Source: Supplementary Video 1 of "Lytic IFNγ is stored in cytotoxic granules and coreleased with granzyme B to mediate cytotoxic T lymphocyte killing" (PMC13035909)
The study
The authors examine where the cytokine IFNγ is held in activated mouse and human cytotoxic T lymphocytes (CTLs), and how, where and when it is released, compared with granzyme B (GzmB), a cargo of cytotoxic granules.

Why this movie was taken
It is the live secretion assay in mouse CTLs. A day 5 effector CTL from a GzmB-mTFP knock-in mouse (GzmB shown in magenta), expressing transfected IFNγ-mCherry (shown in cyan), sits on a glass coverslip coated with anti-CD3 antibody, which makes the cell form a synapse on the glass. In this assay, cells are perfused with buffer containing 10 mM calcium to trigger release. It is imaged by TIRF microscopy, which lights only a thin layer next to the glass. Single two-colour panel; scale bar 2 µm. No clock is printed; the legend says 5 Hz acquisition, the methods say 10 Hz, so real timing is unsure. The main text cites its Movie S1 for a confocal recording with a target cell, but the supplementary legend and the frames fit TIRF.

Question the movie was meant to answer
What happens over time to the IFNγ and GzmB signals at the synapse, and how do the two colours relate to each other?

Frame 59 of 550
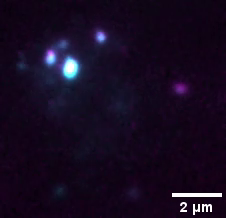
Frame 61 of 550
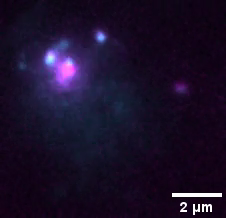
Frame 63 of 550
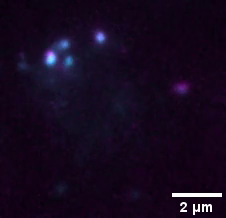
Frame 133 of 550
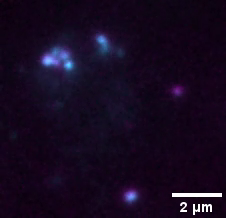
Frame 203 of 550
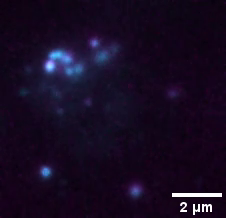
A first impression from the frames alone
An IFNγ-dominated organelle that looks like the never-fusing outer-edge body released a strong GzmB cloud. Seen: at frames 47-59 the body that later fuses has an IFNγ-dominated rim and a mixed core, very like the outer-edge body from about frame 314 onward. At frame 61 its site shows a large, bright GzmB cloud. This changes the last note and the summary, which treated IFNγ-heavy organelles as possibly unable to fuse here: one organelle of that appearance did fuse, and it held a lot of GzmB. Inference: the GzmB signal of IFNγ-heavy organelles may be under-read. Possible causes are display saturation, depth, mild acid dimming of mTFP, or energy transfer from mTFP to densely packed mCherry that is relieved when cargo disperses. If so, much of the apparent variety in cargo ratio could be optical rather than separate granule classes.

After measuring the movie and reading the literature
Cytokine-rich granule also held and released granzyme B
In one killer cell, one granule that looked mostly filled with the cytokine IFNγ also released granzyme B, but granzyme brightened at all three fusions seen, so this brightening gives no sign that granzyme is specially hidden in IFNγ-rich granules.

The tests that would settle the cause could not be run: raw data, mTFP lifetime, mCherry bleaching, cells without IFNγ-mCherry and neutralised granules. Everything below rests on one cell, one movie and three fusions, of which one is IFNγ-heavy.

Killer T cells keep GzmB, and here also IFNγ, in granules that fuse with the membrane facing the glass. The first reader saw that the body fusing at frame 61 looks IFNγ-dominated, like a later edge body that has not fused by frame 550, yet releases GzmB.

That is confirmed. In outer rings both bodies carry about two to three times more IFNγ than GzmB signal, while the mixed granule fusing at frame 499 shows the reverse. The frame-61 body vanishes in one frame with a large cloud. Two corrections: it was not GzmB-poor, since its GzmB was already clipped, and the cloud holds more IFNγ than GzmB in total, only more spread.

The proposed under-reading is not supported in its specific form. GzmB rises at 3 of 3 fusions: about 4-6 times for an IFNγ-poor body, 5-9 for the IFNγ-heavy one and 4-11 for the mixed one, depending on the denominator. The ranges overlap. The IFNγ share falls least on release from the IFNγ-heavy body, the opposite of what relief of energy transfer predicts. The order of the three shares is kept, so granule variety is probably partly real.

My preferred cause, cargo moving into the bright TIRF layer, is large enough in a simple model but untested. One result speaks against it as the whole story: IFNγ gains less than GzmB at 3 of 3 fusions. In the human movie, with labels swapped, the green-channel label rises more at 5 of 5. A label effect common to all granules, or alternating colour recording, therefore remains open. The IFNγ-poor control body also carries some IFNγ, so it is not a clean control.

What survives is modest: an IFNγ-heavy look does not mean that a granule lacks GzmB or cannot fuse (1 example), and colours on a clipped display are poor measures of cargo. The paper already reports 60.9% double-positive release events and defines fusion by a cloud; Figs. 1, 2 and 5 were viewed. The nearest earlier paper shows brief brightening and a cloud with GzmB-mCherry alone. In this mouse the mTFP linker is cleaved in granules, so the cloud may be mostly free mTFP.

A weak lead is that IFNγ may leave first: 2 of 2 mouse and 3 of 5 human fusions, with two human events against.

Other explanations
1. A brightening of mTFP common to all granules (acid dimming, self-quenching or some energy transfer) on top of geometry. For: GzmB gains more than IFNγ at 3 of 3 mouse fusions; in the human movie, where the labels are swapped, the whole-frame rise is larger for the green-channel label (now IFNγ-mNeonGreen) at the peak of 5 of 5 events, so the excess may follow the label or colour channel. Against: mTFP is described as only weakly acid sensitive; mNeonGreen is a different, more pH-sensitive label; human bodies are clipped. About 20%.

2. Energy transfer specifically hiding GzmB in IFNγ-heavy granules (the first reader's idea). For: possible label pair; frame-61 gain is largest with one denominator. Against: IFNγ-poor and mixed bodies gain similarly; the IFNγ share falls least at frame 61. n = 1 IFNγ-heavy fusion. Untested by lifetime or bleaching. About 8%.

3. Display saturation alone. Real, but it hides only about 20% of GzmB (36-37k clipped, 46k fitted), not 5x. About 2%.

4. A hidden neighbouring granule supplied the cloud. The GzmB-rich neighbour was already spent at frame 30, and both signals leave the body in one frame. About 5%.

Modifier, not a rival: alternating colour recording. 10 Hz with 100 ms exposure against a 5 Hz legend fits it (inference). If so, one-frame cloud colours are unreliable, including my share comparison.

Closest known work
Nearest: PMC4546685 (opened). Human CTLs with GzmB-mCherry under TIRF: the granule brightens briefly at fusion, a surrounding cloud appears and dissipates. Same phenomenon without a second label; differs in label, species and no IFNγ. 

PMC13035909 (source, opened): same co-release; no intact against cloud comparison.
PMC7375811 (opened): the GzmB-mTFP mouse; mTFP weakly acid sensitive; the linker is cleaved in granules, so the cloud may be largely free mTFP.
PMC8873490 (opened): single- and multi-core granules; fusion defined by a GzmB diffusion cloud.
PMC4474633 (opened): pH-sensitive labels often flash at fusion, mCherry does not, in other secretory cells.
PMC12295074 (opened): IFNγ in GzmB-positive granules, fixed cells only.

Left as new: only that, in one cell, the GzmB label gains 4-10x in 3 fusions of differing IFNγ share. This is a measurement detail, not a biological finding.

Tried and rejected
My first draft treated the frame-30 body as nearly IFNγ-free. Rejected: unsaturated far-side loss gives IFNγ/GzmB 0.27 (23 clipped GzmB pixels remain) and the adjacent IFNγ body moved by under 1 px.

My first draft gave one gain per fusion. Replaced by ranges over nine windows and three denominators; they overlap.

Clipping-aware IFNγ fits: degenerate (84k-381k for one body), only ordering kept; the frame-314 fit of the mixed granule locked on a neighbour.

Cloud half-radius as a speed measure: differs at frame 61, not at frame 499.

GzmB lag in the human movie: 3 of 5 for, 2 of 5 against.

Global flash or splice: not supported; clouds are locally centred at three sites.

